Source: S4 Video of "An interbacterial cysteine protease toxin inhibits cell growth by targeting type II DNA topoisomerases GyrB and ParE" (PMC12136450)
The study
The authors examine Cpe1, a predicted papain-like cysteine protease effector of Escherichia coli linked to the type VI secretion system, and Cpi1, the protein encoded next to it and proposed to be its cognate immunity protein. They express the Cpe1 toxin domain (Cpe1tox) inside E. coli, with or without Cpi1, and follow the cells.

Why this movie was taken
It is one of a set of four time-lapses: empty vector, Cpe1tox alone, a catalytic-site mutant (C362A), and this one, Cpe1tox together with Cpi1. Live E. coli (lab strain, apparently BL21(DE3)) lie on a 1.5% agarose pad containing arabinose and IPTG, which induce Cpe1tox and Cpi1 respectively. Single panel, phase contrast, 60x objective, no fluorescent marker. One image every 10 min; 16 frames. The printed clock runs from 00:00:00 to 00:02:30, which with the 10 min interval is read as days:hours:minutes, so 150 min. Scale bar 2 µm.

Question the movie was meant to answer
How do the growth, division and shape of cells making both proteins change, if at all, over time?

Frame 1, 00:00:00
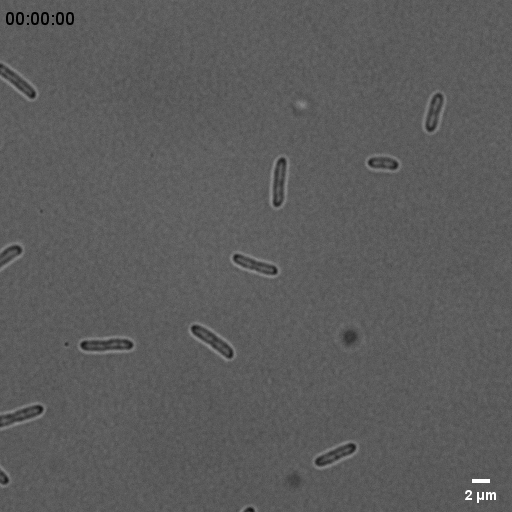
These are single *E. coli* rods, each enclosed by a peptidoglycan wall that it must enlarge to grow. Normally a rod inserts new wall along its sides, keeping its width nearly constant, while it copies and separates its chromosome; an FtsZ ring at midcell then directs the septum that makes two daughters. On a pad with nutrients, repeated rounds build a microcolony.

The experiment loads this cycle with a possible poison and its proposed antidote. Arabinose induces Cpe1tox, a predicted cysteine protease that could cut proteins the cell needs, and IPTG induces Cpi1, which would probably protect by binding the toxin and blocking its activity. If Cpi1 neutralises Cpe1tox, cells should elongate and divide on schedule. If it fails, they might stall, lyse, or keep elongating without dividing into filaments, depending on what the protease cuts.

At the start the cells look healthy: they are scattered, smooth-sided and phase-dark, so their cytoplasm is dense and retained, with no ghosts or bulges. Their lengths, about 3.5 to 6 µm at similar width, fit an unsynchronised population, and a few longer rods have a faint midcell waist, perhaps early constriction. One frame cannot show whether they are growing, or how much of either protein they contain.

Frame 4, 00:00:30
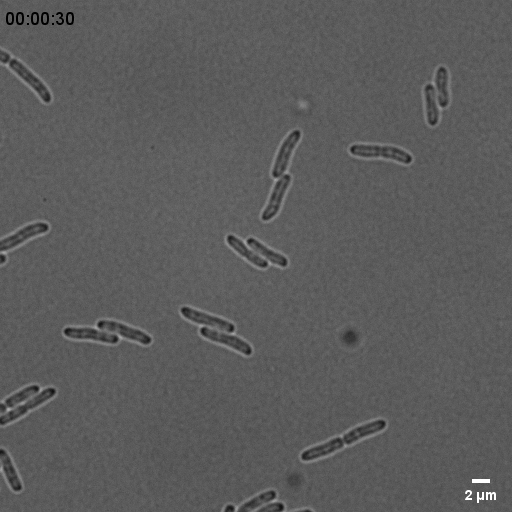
The cells are growing and dividing quickly. The shortest rod lengthens from about 3.5 to 7 µm, and several others also roughly double their total length including daughters, so biomass doubles in about 30 min. Width hardly changes, which indicates that new wall is still going into the sides.

Division keeps pace: midcell waists deepen into clefts over 10 to 20 min, and most rods that were single are now pairs. This supports the earlier reading of the faint waists as early constriction. The shortest rod has only a shallow waist, as expected if it began earlier in its cycle. By 30 min several pairs have slid from end-to-end to overlapping side by side, probably because hydrolases split the shared septal wall and continued elongation pushed the freed poles past each other.

No cell lyses or filaments. That fits Cpi1 blocking Cpe1tox, but toxin may still be accumulating, so this early normal growth cannot yet prove protection.

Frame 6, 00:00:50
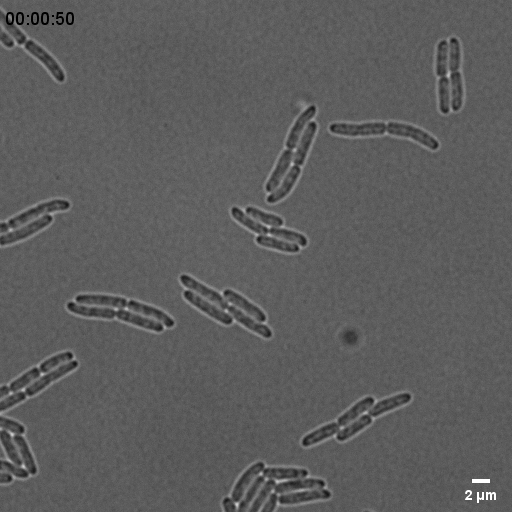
The cells complete another round of division without slowing, so most pairs are now quartets. Total cell length in several families rises about 1.8-fold in 20 min, a doubling time near 25 min. Daughters are again about 4 to 6 µm long at unchanged width, so division is keeping pace with elongation.

Sister cells stay loosely in step: in one family one sister has split by 40 min while the other is only waisted, and both are divided by 50 min. The initially shortest rod divides by 40 min and is still a pair, each daughter now over 6 µm, which supports its being earlier in its cycle rather than blocked.

Several quartets pack into two-by-two arrays as newly separated cells slide alongside one another, probably driven by continued elongation while contact and adhesion to neighbours and pad hold them together.

Still no cell lyses, stalls or filaments, but this cannot yet be credited to Cpi1. In the paper's toxin-alone movie, cells at 50 min are also still growing and most still divide into quartets, with only an occasional rod beyond 10 µm. Any division block from Cpe1tox would be expected to show clearly only later.

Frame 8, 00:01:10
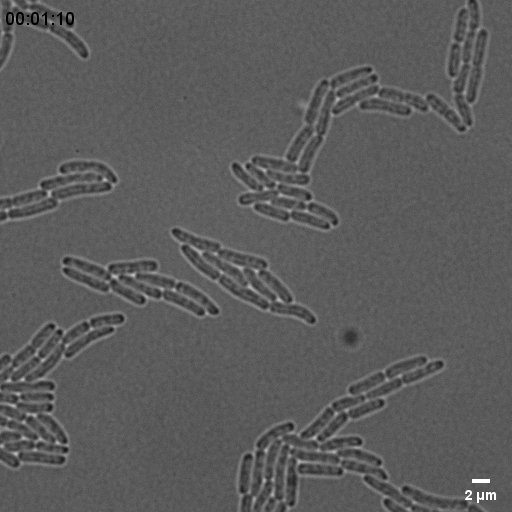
The cells complete another round of growth and division at an undiminished rate: the five families that were clear quartets and stay in view now hold eight cells each. Their total length again rises about 1.8-fold in 20 min, at unchanged width. Sister branches remain nearly synchronous; in two families all four cells reach 60 min long and waisted, and all have divided by 70 min. The initially shortest rod's lineage goes from two cells to four, confirming it was merely a cycle behind. A few rods near 7 µm look like cells nearing division, not filaments.

Growth now reshapes the colonies. Daughters end to end at 60 min hinge at their shared poles and fold alongside each other by 70 min, probably as elongation buckles chains held by contact and adhesion. Separate families also collide and merge.

No cells lyse. Since growth has diluted any starting Cpi1 about sixfold, lasting protection would require continued Cpi1 synthesis, though toxin production remains unseen here.

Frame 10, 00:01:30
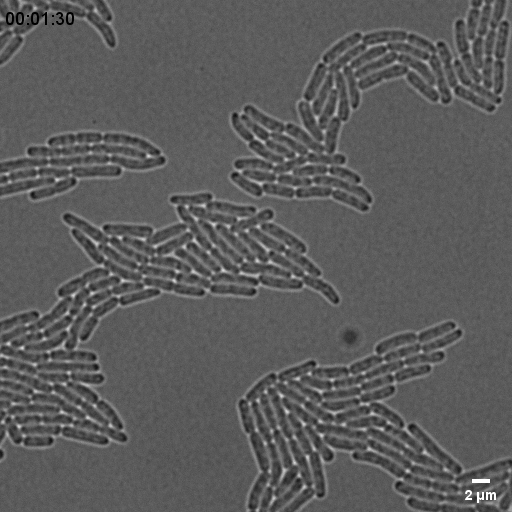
The cells complete roughly another round of growth and division without slowing: the cluster beside the arch goes from about 10 cells to about 19 in 20 min. Most rods remain about 4 to 7 µm long at unchanged width, so wall growth and septation are still balanced. The long curved rod at the tip of one colony splits by 80 min, and one daughter is already divided or deeply constricted at 90 min while its sister is undivided. This supports the earlier reading of long rods as pre-divisional and shows synchrony loosening. One rod near 8 µm has no clear cleft yet, but it is isolated.

Growth increasingly meets mechanical resistance. Cells form patches of aligned rods as three families collide and fuse, and a chain anchored between two colonies bows into an arch several rods wide, still flat on the pad, probably through in-plane compressive buckling.

No cell lyses. Any starting Cpi1 is now diluted roughly tenfold, so if active toxin is being made, the cells must be replenishing their immunity protein.

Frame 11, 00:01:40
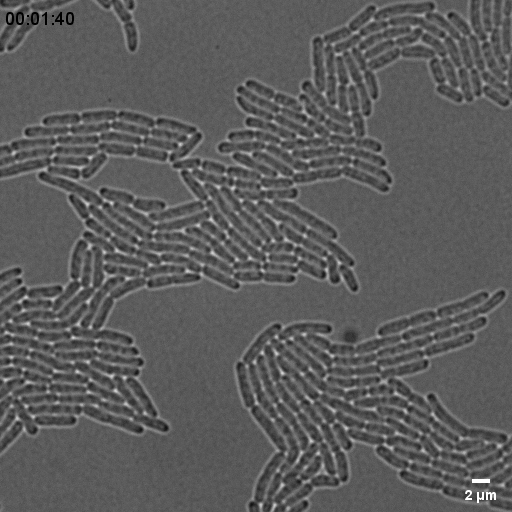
The cells divide again in large numbers without slowing, and most new daughters are about 4 µm long at unchanged width. Two neighbouring rods along the central colony's lower edge become four short, stacked cells, so close relatives remain partly synchronous. Meanwhile rods on the outstretched arm of the lower colony reach about 6 µm, probably nearer the end of their cycle.

The rod near 8 µm noted earlier appears to have divided: about 6 µm remains in its place, with a shorter cell hinged at its end. This supports late division rather than a septation block.

The central colony now joins the cluster beside the arch and touches the tip of the colony to its other side, where an end cell swings crosswise, probably pushed by contact and further elongation.

No cell lyses and no filaments accumulate, so protection by Cpi1 remains plausible, provided that active toxin is present.

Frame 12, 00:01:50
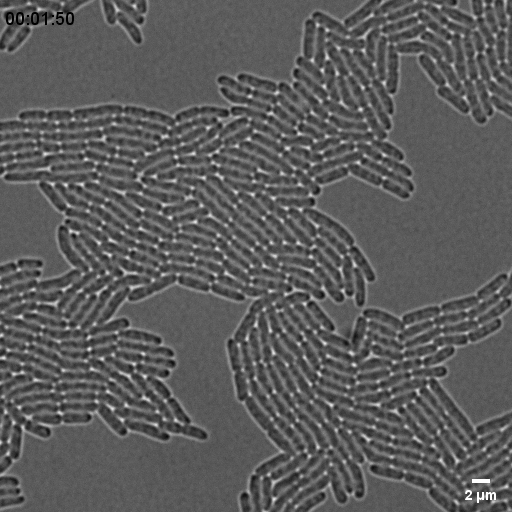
The cells keep growing and dividing quickly, and expansion now turns neighbouring colonies into a nearly continuous sheet. The lens-shaped space between the central colony and the colony above it fills with rods in 10 min, while the lower colony's tip reaches the central colony's lower edge. The new tissue-like sheet still appears one cell thick: rods slide and rotate into gaps, leaving aligned patches that meet at sharp angles, probably because sideways displacement still costs less than lifting off the pad.

Division remains on schedule. Rods on the lower colony's outstretched arm, about 6 µm long before, are now mostly about 4 µm, supporting the earlier reading that they were late in their cycle. One rod at that colony's right side is near 8 µm without a clear cleft, but most cells near it are normal in length.

No cell lyses or turns pale, and width holds steady even in crowded areas. Septation and wall growth therefore remain intact, consistent with continuing Cpi1 protection if active toxin is present.

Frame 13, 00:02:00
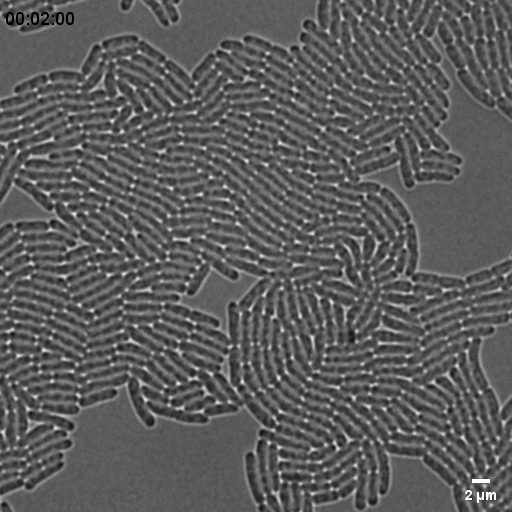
The cells keep elongating and dividing, but they have less room, so growth now shows up as buckling and gap-filling. The colony at the left pushes rods across the open space to the flank of the lower colony, leaving a small pocket between them. Along the central colony's upper edge, formerly near-parallel rods bulge outward and some turn crosswise, probably because elongating rows are compressed end to end. Where the central and lower colonies meet, rods close the notch and curve around one another in a swirl. No second layer is evident: the dark spot there is not a tipped cell, because it sits at the same place on bare pad from the start and in the paper's other three movies, as dirt in the light path would.

The rod near 8 µm at the lower colony's right side now appears to be two cells of about 5 µm, so it was probably late in division. Most rods remain about 4 to 6 µm long at steady width, and the bent ones sit where packing is tight, suggesting mechanical bending rather than wall failure.

No cell visibly lyses. Continued Cpi1 protection remains plausible, provided active toxin is present.

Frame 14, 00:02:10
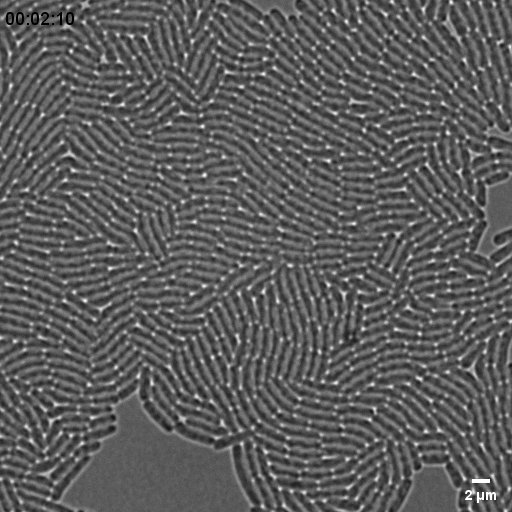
The cells are still growing fast enough to make the sheet nearly confluent: they now cover about 95% of the field, up from about 84% 10 min ago. The pocket between the left and lower colonies closes, and the open ground above the central colony fills with rods, some of them probably pushed in from families beyond the view. Growth inside the sheet must now displace whole patches, so rods rotate where the colonies press together. Beside the closed pocket they now form steep, parallel ranks, and sharp-angled seams and tiny voids remain where patches meet.

Division also continues. The curved rod at the left colony's lower edge, about 5.5 µm before, now appears to be two hinged cells totalling 7 to 8 µm, close to the earlier growth rate. The sheet still looks one cell thick.

Rods inside the sheet look paler, probably because phase halos overlap in tight packing; cells at free edges stay dark. I see no lysis or filaments, so Cpi1 protection remains plausible if active toxin is present.

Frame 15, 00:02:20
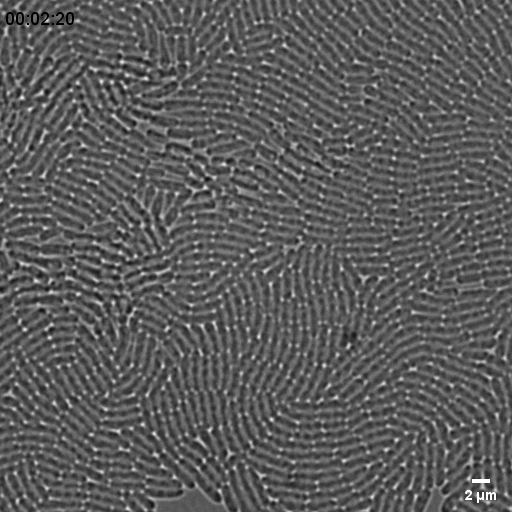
Growth has now used up almost all the free surface, and the sheet appears to be starting to escape out of plane. The open ground below the left and lower colonies shrinks to a sliver as the cell front advances roughly 10 µm in 10 min, and the gaps at the right side close. An edge can move this far because each cell's elongation adds to the push on those beyond it.

Inside the left half, previously even ranks break into irregular bands where rods seem to cross, with dark ends and uneven bright outlines; one band reaches toward the centre. Compressed cells there are probably tilting or wedging over one another, the beginning of a second layer; local defocus could contribute. In other E. coli microcolonies under agarose, confocal imaging shows a second layer forming near colony centres, or often where colonies collide (PMC4208374), as several have here.

Where the sheet is still flat, rods remain mostly 4 to 5 µm long at normal width, so division continues to match elongation. I see no clear lysis or filaments, though overlap could hide an isolated damaged cell. Cpi1 protection remains plausible.

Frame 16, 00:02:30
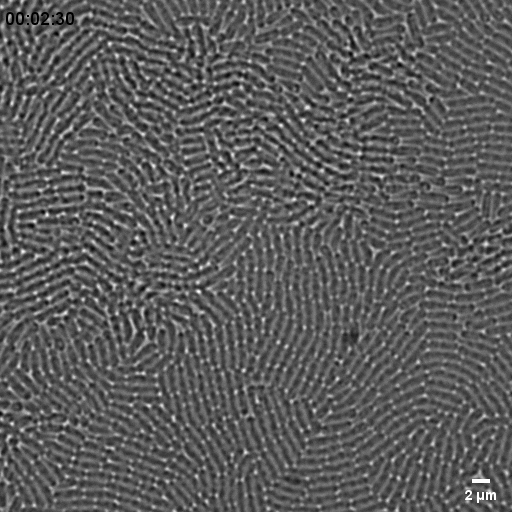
The cells have filled the whole field, and continued growth is now pushing the sheet out of plane over a wider area. The last open ground below the lower colony closes within 10 min. Across the left and upper parts of the field, and in a new patch at the right edge, even ranks give way to short, crossing bands, and one round profile about a cell wide fits a rod standing on end. Overlap is therefore more likely than defocus alone, probably because confined rods keep elongating and lifting now costs less than sliding.

In the flat lower region, rods remain short, about 3 to 5 µm, and lie in tight rows about 1.1 µm apart. I see no clear lysis or filaments, though layering could hide some.

The contrast with the paper's toxin-alone movie is now plain. There, cells at 150 min have become long filaments, many of 10 to 25 µm, and roughly a third of the pad is still bare; the toxin blocks division rather than bursting cells. Here cells of ordinary length fill the field. That strongly fits Cpi1 neutralising Cpe1tox, although evidence that as much toxin was made here is still needed.

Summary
Each *E. coli* rod inserts new wall along its sides at constant width, then divides at midcell. Here that cycle runs while inducers are present for Cpe1tox, a predicted protease, and Cpi1, its proposed inhibitor. Scattered rods (0 min) become pairs by 30 min, mostly quartets by 50 min and families of about eight by 70 min. Total length doubles about every 25 to 30 min, with no visible lag. Sister branches begin nearly in step, then drift apart.

From about 70 min, growth also shapes the colonies: chains hinge, fold and bow, and by 100 min several families have fused. By 130 min they cover about 95% of the field as a sheet of aligned patches. With little room left, rods probably begin tilting over one another at 140 min, and overlap spreads by 150 min. I saw no clear lysis or filamentation.

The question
Cells induced for both proteins grow, divide and keep their rod shape with no evident defect. The 0 to 70 min frames show this best, because families can be followed; at 100 and 130 min, normal width and septation persist in crowded colonies. Individual fates are less certain at 140 to 150 min, when rods overlap.

The companion movies give this meaning. With Cpe1tox alone, cells still grow and mostly divide to about 50 min, then elongate without keeping up division; by 110 to 150 min many are filaments of 10 to 25 µm, with no obvious lysis, and about a third of the pad stays bare. Empty-vector and C362A cells stay short and fill the field, as here. The telling frames in this movie are therefore those after about 80 min, and the telling sign is the lack of filaments rather than the lack of lysis. Cpi1 neutralising Cpe1tox is the best reading, yet weaker toxin expression in the two-protein strain would look the same; immunoblots for both proteins are needed to separate these explanations.

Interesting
1. Rods pack more tightly late: in the flat lower region the density of cell ends rises by about a quarter from 120 to 150 min, as rods become somewhat shorter and rows draw closer. Division may outpace elongation as nutrients, oxygen or space run short. The empty-vector sheet shows a similar rise, so this is probably crowding and not Cpe1tox. Confidence is moderate, since packing blurs cell ends. Test: segment membrane-stained cells under fresh-medium perfusion.

2. Overlap appears first inside the left half, while the flat lower region stays ordered. Compressive stress may exceed resistance to lifting there first; second layers in other E. coli microcolonies start near the centre or where colonies collide (PMC4208374). C362A cells also show disordered, overlapping-looking patches at 150 min, so the toxin is unlikely to cause it. I am fairly confident of overlap, but less so of its cause. Test: confocal stacks on pads of different stiffness, or with adhesion mutants.

3. A few rods reach about 8 µm before apparently dividing, as at the lower colony's right side from 110 to 120 min. Rods of about 8.5 µm also occur in the empty-vector movie, so ordinary variation is the simpler explanation; brief, incomplete toxin neutralisation remains possible with low confidence. Test: compare division-length distributions with empty vector and C362A, and vary IPTG while tagging Cpi1 to relate its level to division delay.

